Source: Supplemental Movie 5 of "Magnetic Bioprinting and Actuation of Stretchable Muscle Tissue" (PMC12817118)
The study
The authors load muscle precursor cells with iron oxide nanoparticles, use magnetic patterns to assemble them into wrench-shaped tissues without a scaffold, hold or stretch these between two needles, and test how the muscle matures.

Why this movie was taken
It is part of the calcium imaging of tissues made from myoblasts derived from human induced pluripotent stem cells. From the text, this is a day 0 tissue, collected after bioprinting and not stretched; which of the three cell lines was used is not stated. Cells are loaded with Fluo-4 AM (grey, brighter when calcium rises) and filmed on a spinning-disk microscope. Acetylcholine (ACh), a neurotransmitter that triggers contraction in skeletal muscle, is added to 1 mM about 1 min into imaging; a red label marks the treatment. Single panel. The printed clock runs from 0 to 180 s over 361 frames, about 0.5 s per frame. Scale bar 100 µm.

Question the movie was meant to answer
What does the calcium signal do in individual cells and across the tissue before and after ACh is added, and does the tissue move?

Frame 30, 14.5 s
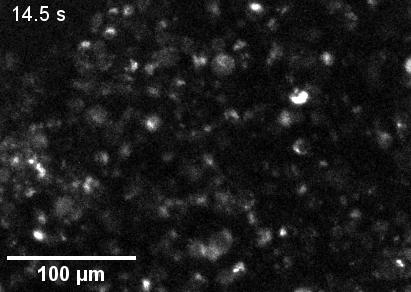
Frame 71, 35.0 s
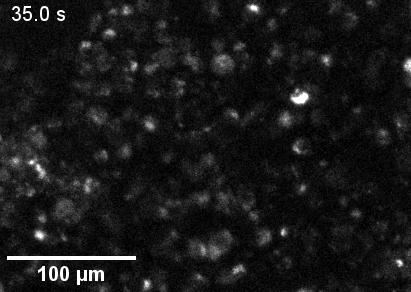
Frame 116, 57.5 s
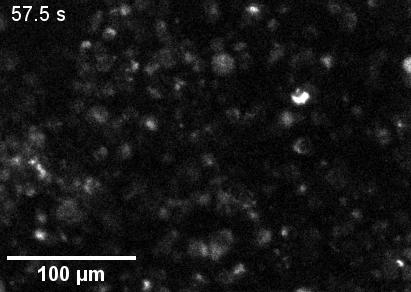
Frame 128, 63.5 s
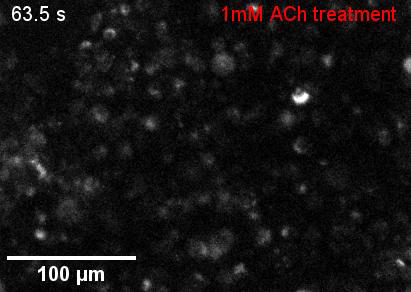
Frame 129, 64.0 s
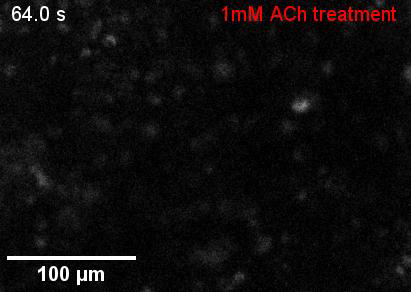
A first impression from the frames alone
One myoblast fires repeatedly before and after ACh, and its 69 s event may have been triggered by the push. The notes place a clear rise near 16 s, before ACh, further rises near 69, 92 and 151 s, and a possible new start from about 177 s. Core and surrounding body brighten and recover in place while neighbours do not follow. The 69 s event comes about 2 s after the tissue stops moving and before most other responders, so it could be a mechanically triggered event in an already excitable cell. The spacing is irregular, and the 92 s and 177 s events are weak. Intrinsic store cycling or stretch-gated entry is my inference. An autonomously active cell in a day 0 tissue matters because such events could be miscounted as ACh responses.

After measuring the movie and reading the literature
A lone muscle precursor flashes before and after acetylcholine
One cell in a freshly printed muscle tissue gives four complete brief calcium flashes in three minutes, one before and three after the drug, an activity the paper already reports for such tissues; whether the push of adding the drug set off one of them cannot be tested here.

The push idea cannot be tested in this material: ACh and liquid arrive together, there is no vehicle addition, and it concerns one event in one cell.

What is seen is solid. In one cell, four complete calcium flashes peak at 15.5, 69, 93 and 151 s, one before and three after ACh, and a fifth rise is cut off by the end of the film. All four fill the same disc, about 13 µm across; the bright core lies off its centre and mainly bleaches, so it is probably a static inclusion. Eighteen neighbours change by at most +5 % at those times. One automatic measurement applied to every spot finds the same four events here, while none of 113 other spots has four and two have three. The cell is the most repetitive of 114, but not a category of its own. Stricter and looser detectors performed less well and give no prevalence.

The timing of the 69 s event is ambiguous. The cell is at baseline at 65.5 s, in a frame still displaced, and rising at 66 s as the tissue settles; focus is softer than before the push. That timing suits a push or a fast ACh response. Against a special trigger, the event resembles the cell's own flashes at 16 and 151 s, and is narrower than all 26 other post-ACh responses, although three of those fall within this cell's own range of widths. No other spot of 113 has a confirmed brief event peaking at 66-71 s; two candidates were leakage from nearby responders. A chance onset in a given 3 s window has a probability near 7 %, more once the cell was chosen by eye (inference). I favour coincidence of an ongoing spontaneous series at 65 %, ACh at 22 %, the push at 12 %. The mechanism is untested.

The paper already holds the main point. It states that day 0 fluctuations were present in all hiPSC lines, averages 4.7 per minute in flickering cells and cites this movie; Fig. 8E shows no significant change with ACh at day 0. Frequencies were counted before and after ACh in fluctuating cells, so confusion with ACh responses is partly covered. Figs S19 and S33 were not available. The two day 3 calcium movies also show spontaneous events above an inverted control (59 vs 22 of 228 spots; 20 vs 7 of 171), though only after registration. PIEZO1-dependent spontaneous transients are published in mouse muscle stem cells (PMC9711862). What remains is one ambiguous coincidence, useful mainly as a reason to run a vehicle control.

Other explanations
1) ACh triggered or advanced the 69 s event (and perhaps the 93 s one), about 22 %. For: 26 other spots respond afterwards, mostly from 69 s on; 3 of 4 complete events follow ACh. Against: much briefer than most responders (23 of 26 wider than the target's range); the same event occurs before ACh and at 151 s.
2) Push-triggered, about 12 %. For: rise visible as motion ends (66 s); published PIEZO1-dependent fluctuations in mouse muscle stem cells (PMC9711862). Against: 0 of 113 other spots show a confirmed brief event peaking at 66-71 s; two detector hits (x 239, y 46; x 150, y 68) proved to be nearby responders leaking into the surround; 3 of 4 events have no motion.
3) Focus, drift or display artefact for the series, about 1 %. Against: flat neighbours, fixed disc, no motion at 16, 93 and 151 s. Refocusing may shape the first frames of the 69 s event.

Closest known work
Nearest: PMC12817118 (source, opened by passages and figures): reports and counts the same phenomenon, citing this movie; what is left is the timing of one event in one cell. PMC9711862 (opened by passages): spontaneous calcium transients in isolated mouse muscle satellite cells, almost abolished without external calcium and reduced by Piezo1 deletion; same kind of event in muscle precursors, but mouse, isolated cells, and no ACh or push test in the passages read. PMC5756430 (opened by passages): human iPSC skeletal myocytes, spontaneous contractions from 7-10 days; later stage. PMC8834081 and PMC5967302: search abstracts only, not opened; Piezo1 in myoblast fusion.

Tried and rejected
Registration call failed on a library argument. Whole-spot ROI: mixes static core with flash. Loose peak detector: 23 vs 20 inverted, so not used for prevalence. Strict detector: 4 vs 1 spots before ACh, too few for prevalence, and missed 2 of the target's 4 events. Unregistered Movies 6 and 7: no excess; after registration and width limits there is an excess, but inverted counts remain substantial. 'Second cell with four events' (x 383, y 134) softened: the automatic ring measure gives 3, missing 22.5 and 156 s and including a 74 s event overlapped by a neighbour. Two apparent push-time events in other spots rejected as surround contamination. My earlier wording that the 69 s event is unlike the other ACh responses was too strong: 3 of 26 overlap. Literature searches found no closer open paper.

